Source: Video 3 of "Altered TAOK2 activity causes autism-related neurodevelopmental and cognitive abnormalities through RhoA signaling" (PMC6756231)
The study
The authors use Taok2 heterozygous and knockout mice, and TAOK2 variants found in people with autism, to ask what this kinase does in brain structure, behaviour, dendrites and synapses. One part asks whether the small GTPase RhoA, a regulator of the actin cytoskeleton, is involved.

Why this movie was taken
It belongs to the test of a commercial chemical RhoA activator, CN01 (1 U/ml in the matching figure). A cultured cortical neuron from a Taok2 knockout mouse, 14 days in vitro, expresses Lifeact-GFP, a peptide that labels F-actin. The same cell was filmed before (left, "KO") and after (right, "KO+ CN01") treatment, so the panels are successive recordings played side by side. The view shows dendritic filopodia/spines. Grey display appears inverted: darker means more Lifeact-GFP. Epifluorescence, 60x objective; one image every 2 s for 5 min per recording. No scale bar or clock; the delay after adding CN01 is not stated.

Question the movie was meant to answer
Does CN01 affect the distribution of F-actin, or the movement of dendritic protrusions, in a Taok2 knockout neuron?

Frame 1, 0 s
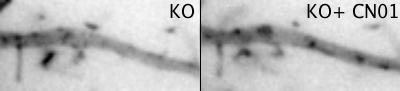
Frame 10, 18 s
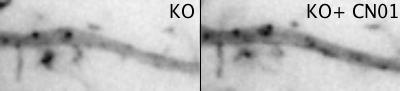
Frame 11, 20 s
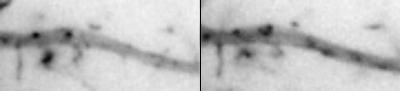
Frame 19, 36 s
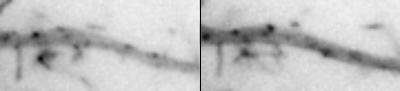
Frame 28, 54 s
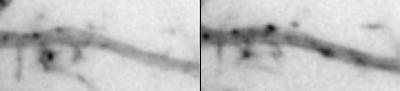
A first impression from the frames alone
The distal actin foci after CN01 sit at sites the untreated shaft also uses. Seen: the first treated frame has three distal foci on a stretch that is smooth in the first untreated frame, so they look drug-induced. Later in the untreated recording, transient foci appear at nearly the same three positions and spacings: one at the start of the thin stretch near 214 s, one mid-distal from about 204 to 292 s, and one far-distal near 68 s and about 204-282 s. The treated far-distal focus near 120 s uses that last site again. With the two thick-shaft sites already noted, about five sites seem shared. Known: hippocampal dendrites have stable actin patches at spine bases and shaft synapses whose filaments turn over. Inference: the shaft may carry a fixed map of assembly sites, with CN01 or time changing how long they are occupied rather than where they are. Some treated foci, such as the edge focus from about 166 s, have no clear match.

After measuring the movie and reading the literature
Dendrite actin spots roughly share places before and after
In one mouse neuron lacking TAOK2, most bright actin spots seen along a dendrite after a RhoA-activating drug lie close to places where actin already came and went before the drug, but on the thin stretch the match is not clearly better than chance.

The decisive test did not pass. Of 14 treated focus events on the thin part of the dendrite, 12 lie within 5 px of an untreated event, but the untreated shaft has so many that randomly shifted positions match 74% of the time (p 0.34; 0.11-0.34 across settings). Of 28 untreated events, 13 match, again as chance predicts. This is one dendrite of one cell.

The resemblance the first reader saw is nonetheless in the pixels. All three spots in the first treated frame lie 2-6 px along x from untreated foci at 66-70 s or 204-278 s, roughly 0.2-0.6 um, and a fourth site on the lower edge also matches. Over the whole shaft the two maps agree best at a +3 px offset, first of 196 shifts, compatible with landmarks. But the two strong thick-shaft spots help that result; for the thin part, sliding by about 37 px fits as well, because sites are evenly spaced. Significant tests on hand-picked sites (p 0.0008-0.07) used sites chosen after looking. The upper-edge focus near 146 px has no counterpart, as the reader said.

What might the sites be? Dendritic actin patches are known to keep their position for an hour while their actin turns over, and most filopodia grow from existing patches. One of the four thin-shaft sites fits: an edge bump, a focus at 142-216 s, then a short filopodium at about 280-300 s. I still favour shared long-lived patches (about 0.55 distally), but this leans on prior knowledge. Fixed or changing shape is a live rival: the static untreated map predicts the treated sites about as well as the flickering part, and focus contrast rises with apparent width at all four sites, though both come from the same label.

The idea that CN01 or time changes occupancy rather than position cannot be decided. Occupancy rises at two of four sites, falls at one and is unchanged at one; at a stricter threshold three fall. Two sites had become continuous before the drug. No vehicle recording exists here, and the analysis images were contrast-enhanced.

The paper shows this cell in Fig. 6g but follows one protrusion; Supplementary Fig. 11i does the same in other cells. I found no statement about shaft foci. It does report more shaft synapses in knockout cortex, which is the reason to look again with PSD-95 and more cells. What survives is a caution: one smooth first frame does not make these foci drug-made, and one dendrite does not prove a fixed map.

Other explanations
1. Chance overlap of dense or evenly spaced foci. For: event-level p 0.11-0.34 (treated to untreated), 74% expected match, 37 px alternative shift. Against: whole-shaft map first of 196; but thick-shaft foci drive part of that. About 0.25 for the distal sites.

2. Static or changing shape (varicosity, out-of-focus protrusion, thickness) with partly cytosolic Lifeact-GFP. For: the static KO map predicts CN01 sites about as well as the fluctuating map; KO focus contrast rises with local apparent width at 4 of 4 sites (r 0.49-0.80); faint signal below the shaft near 160-165 px in both recordings. Against: width is measured from the same Lifeact signal, so an edge focus itself widens it; not an independent test. About 0.17.

3. Camera or sharpening pattern: would sit at zero offset and not switch on and off; registration uncertainty leaves this weakly tested. About 0.03.

4. CN01 makes new sites: fits 2 of 14 treated events, no more; but chance-level matching means new sites among the other 12 are not excluded.

5. Time alone changes occupancy: KO sites 163 and 193 were on continuously from about 184-196 s to the end, before drug. No vehicle recording, so drug and time cannot be separated.

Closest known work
Nearest: PMC6669925 (opened): hippocampal dendritic F-actin patches at spine bases and shaft synapses, stable in presence and position for 60 min with actin turnover. Same: patches in fixed places. Left as new: possible flicker in Taok2 KO and a before/after RhoA-activator pair, in one dendrite.
PMC4381785 (opened): 89% of dendritic filopodia emerge from pre-existing actin patches, which persist after collapse. Same as site 124. Differs: younger neurons, no drug.
PMC6168249 (opened): fly dendritic actin blobs stall at future branch sites. Differs: they propagate.
PMC11326776 (opened): chemical LTP reorganises shaft F-actin into filaments. Differs: stimulus and structure.
PMC7021812 (abstract only): 5-HT4 receptor-RhoA signalling boosts F-actin. No shaft-site map.

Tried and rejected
Event matching as proof: run, came out no better than shifted positions. Distal shift test alone: ambiguous at about 37 px. Longer occupancy after CN01: at contrast 0.25 sites 2 and 4 rise (0.61 to 1.0, 0.74 to 1.0), site 3 is unchanged (0.88) and site 1 falls (0.80 to 0.54); at 0.4, three of four sites fall and only site 4 rises (0.41 to 0.73), itself below its last untreated 100 s (0.90). So it depends on threshold. Brightness comparison between panels rejected: rescue-assay analysis used contrast enhancement and histogram bleach correction. My first draft said KO foci flicker without shape change; a check does not support that and it is withdrawn. Videos 1 and 2 as controls: wrong label. Searches found no paper pairing CN01 with shaft actin patches.

